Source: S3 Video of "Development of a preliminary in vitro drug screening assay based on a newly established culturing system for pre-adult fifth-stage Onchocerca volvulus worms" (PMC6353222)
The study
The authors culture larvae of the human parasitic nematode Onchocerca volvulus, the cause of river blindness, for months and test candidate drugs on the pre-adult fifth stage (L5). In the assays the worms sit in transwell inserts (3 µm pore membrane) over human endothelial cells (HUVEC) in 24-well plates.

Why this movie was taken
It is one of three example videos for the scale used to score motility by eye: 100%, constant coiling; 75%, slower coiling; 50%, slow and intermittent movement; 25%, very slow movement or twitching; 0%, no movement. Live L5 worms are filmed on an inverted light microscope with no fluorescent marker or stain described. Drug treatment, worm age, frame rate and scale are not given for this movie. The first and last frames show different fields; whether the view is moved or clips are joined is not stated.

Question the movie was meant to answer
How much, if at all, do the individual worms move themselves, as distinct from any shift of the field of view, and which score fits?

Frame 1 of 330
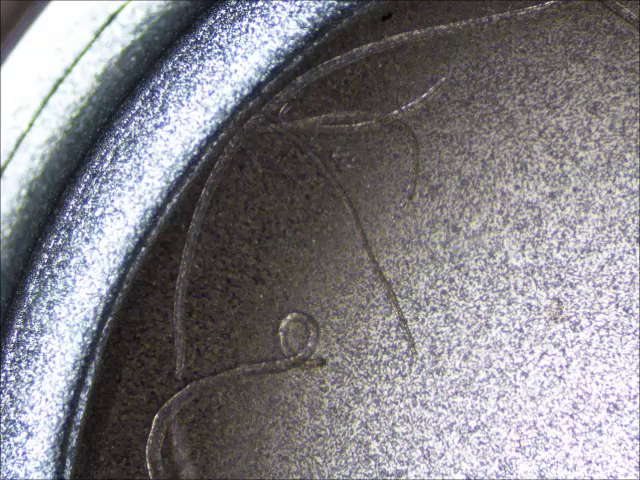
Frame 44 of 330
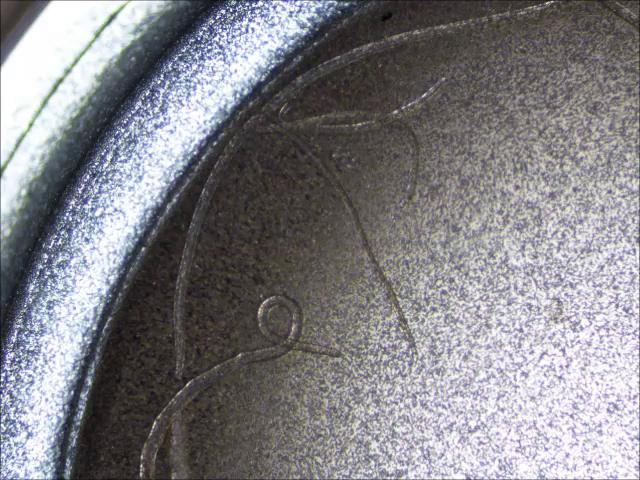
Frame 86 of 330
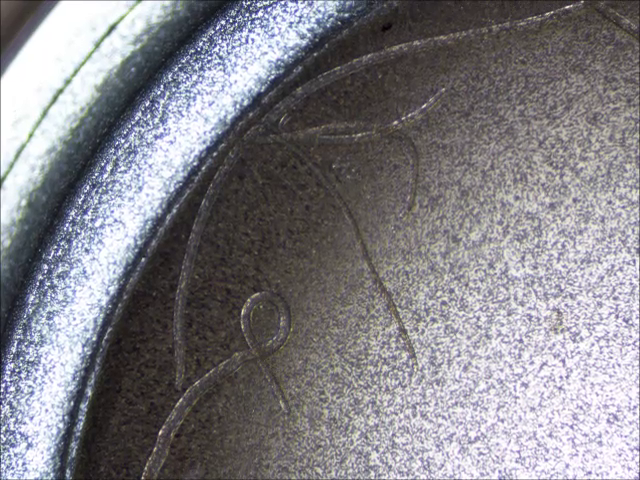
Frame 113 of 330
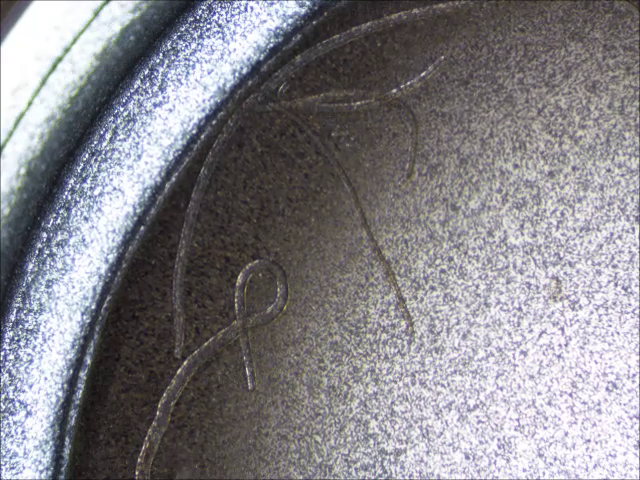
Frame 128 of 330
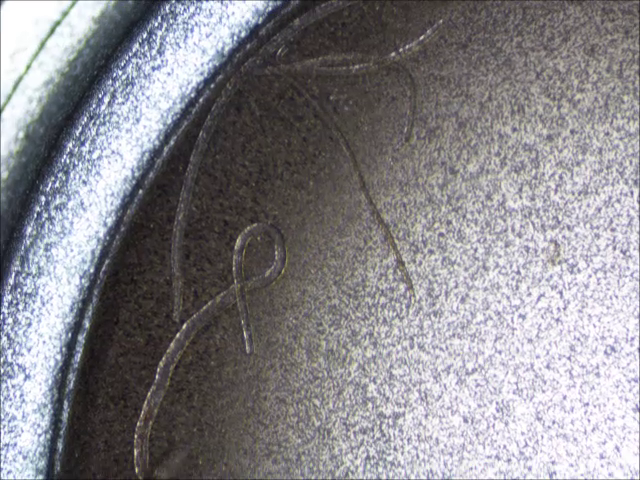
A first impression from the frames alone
A second, out-of-focus body segment moves during the loop's active phase, so the active worm may be using both ends. Seen: in frames 1-57 a blurred, nearly straight segment lies beside and beneath the looped worm's trunk, reaching close to the neighbour's tip. By about frames 75-86 it has gone from that place, although the wall and neighbours barely shift. From about frame 131 the view reaches a sharp turn in the trunk, where only a short blurred piece leads away at a different angle. Inference: if these are one body, the worm is folded back at the turn, and its other end swung or lifted out of focus by several body widths while the loop end was also sweeping. Activity would then not be confined to one end, and the early stretch could score nearer 50% than 25%. A separate second active worm is the main alternative and would change the count of movers.

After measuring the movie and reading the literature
One worm moves in a "no movement" video
In a clip that the paper labels as showing no movement, one worm slowly shifts its looped end while a blurred piece, probably its own folded-back end, swings away, and the three other worm parts tested stay still.

Two tests that would settle the reading cannot be run: a focal stack through the bend, to show one body, and a longer recording, to separate live movement from passive unfolding. What follows is 1 event in 1 worm in 1 movie.

The blurred segment is real and moves. Registration finds no stage shift in frames 1-62. The free end stays at y 416-428 until about frame 59, then withdraws steadily to 465 by frame 89 and shifts to the right. Membrane sharpness stays constant, so general refocusing is not the cause; the segment also dims after about frame 68, which may be local defocus.

Only the looped worm and this segment move. Over frames 1-59, change scores are 0.49 for the loop and 0.43 for the segment, but 0.00-0.01 for three other worm structures and the membrane. This rules against flow and vibration. Worms seen later show no standout change, although the view was not always still.

Is the segment the same worm? Probably. When the far end comes into view, the trunk is still wide near a dark bend and the limb begins there. Trunk, segment and loop shift together at frames 8-14, and both ends speed up at about frame 59. Contact between two worms could also do this. The bend is unseen before frame 128 and the limb around frames 92-115. The trunk does not slide along itself, so the segment is not being pulled round the bend. I infer, but have not seen, that it swings and lifts out of the focal plane.

Is it alive? Likely: movement speeds up late and the loop tip partly reverses. Against this, it nearly stops by about frame 128, and the authors call the clip 0%. Passive unfolding remains at about 20-25%.

S1 and S2 show several moving ends by eye, so two mobile ends are ordinary. The unexpected part is the legend of this clip, "0% motility, no movement". One worm fits about 25%, perhaps low 50%; the three tested others fit 0%. A second moving end does not raise the score, because the scale grades speed and continuity.

Fig 6, S1 Fig, S3 Fig, Fig 2 and Table 1 do not show this. The nearest paper opened on the general problem, PMC4335050, already says that visual scoring is subjective. What is left as new is this one mismatch; its effect on the drug results is untested.

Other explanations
Second worm touching the looped one (about 20%): explains joint shifts by contact and would make two movers. Against: limb begins at the bend, trunk untapered there.
Passive unfolding of a dead or paralysed worm (about 20-25%): fits the authors' 0% label, the single mover and the near stop. Against: speed rises late (frames 59-95) and the loop tip partly reverses after about 128. Not excluded.
Stage jerks or fluid flow (under 5%): loop and segment change with the stage still while all 3 other worm structures do not; speed is lowest when panning is fastest.
Sliding of the trunk through the bend (under 5%): axial texture shift 1 px or less.
Focus change or fading alone (under 3% for early frames): sharpness constant, displacement continuous. Dimming after frame 68 is real and may be local defocus.
Optical ghost (about 2%): it moves differently from the trunk and meets it at an angle.

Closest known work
Nearest: PMC6353222 itself (opened, passages): same clip and scale, labelled 0%. New here is only that one worm in it measurably moves.
PMC7365463 (opened, passages): same L5 assay and scale; no end-resolved motion in those passages.
PMC7671495 (opened, passages): same species, L4; four-category eye scoring; no such case in those passages.
PMC4335050 (opened, passages): says visual motility scoring is subjective and hard to standardise, so the general concern is known; other worms and instrument.
PMC3269415, PMC11161659 (search openings only): automated Brugia motility.
PMC10939432 (search opening only): C. elegans postures.

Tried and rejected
Template tracking of the loop locked on to the membrane and failed its own positive control; its neighbour results are therefore not used alone and patch decorrelation replaces it. Row-440 edge jumped between trunk edges; limb extents sometimes ran on to background. Registration fails after frame 224.
Worms seen later, near-still windows, 40-px tiles: frames 265-274 (shift 0) maximum 0.065, no standout; 239-247 and 263-274 maximum 0.125, no standout; 286-294 maximum 0.161 with a raised median of 0.082, no standout. Windows with shifts have more noise, so slow movement there is not excluded. Positive control, frames 1-14: median 0.001, maximum 0.885, flagged tiles at loop and trunk. Small changes at or near the active worm persist: 0.147 in frames 158-167, 0.218 in 216-225.
Sliding through the bend: tested, rejected. Searches 22, 27 and 28 found no match.

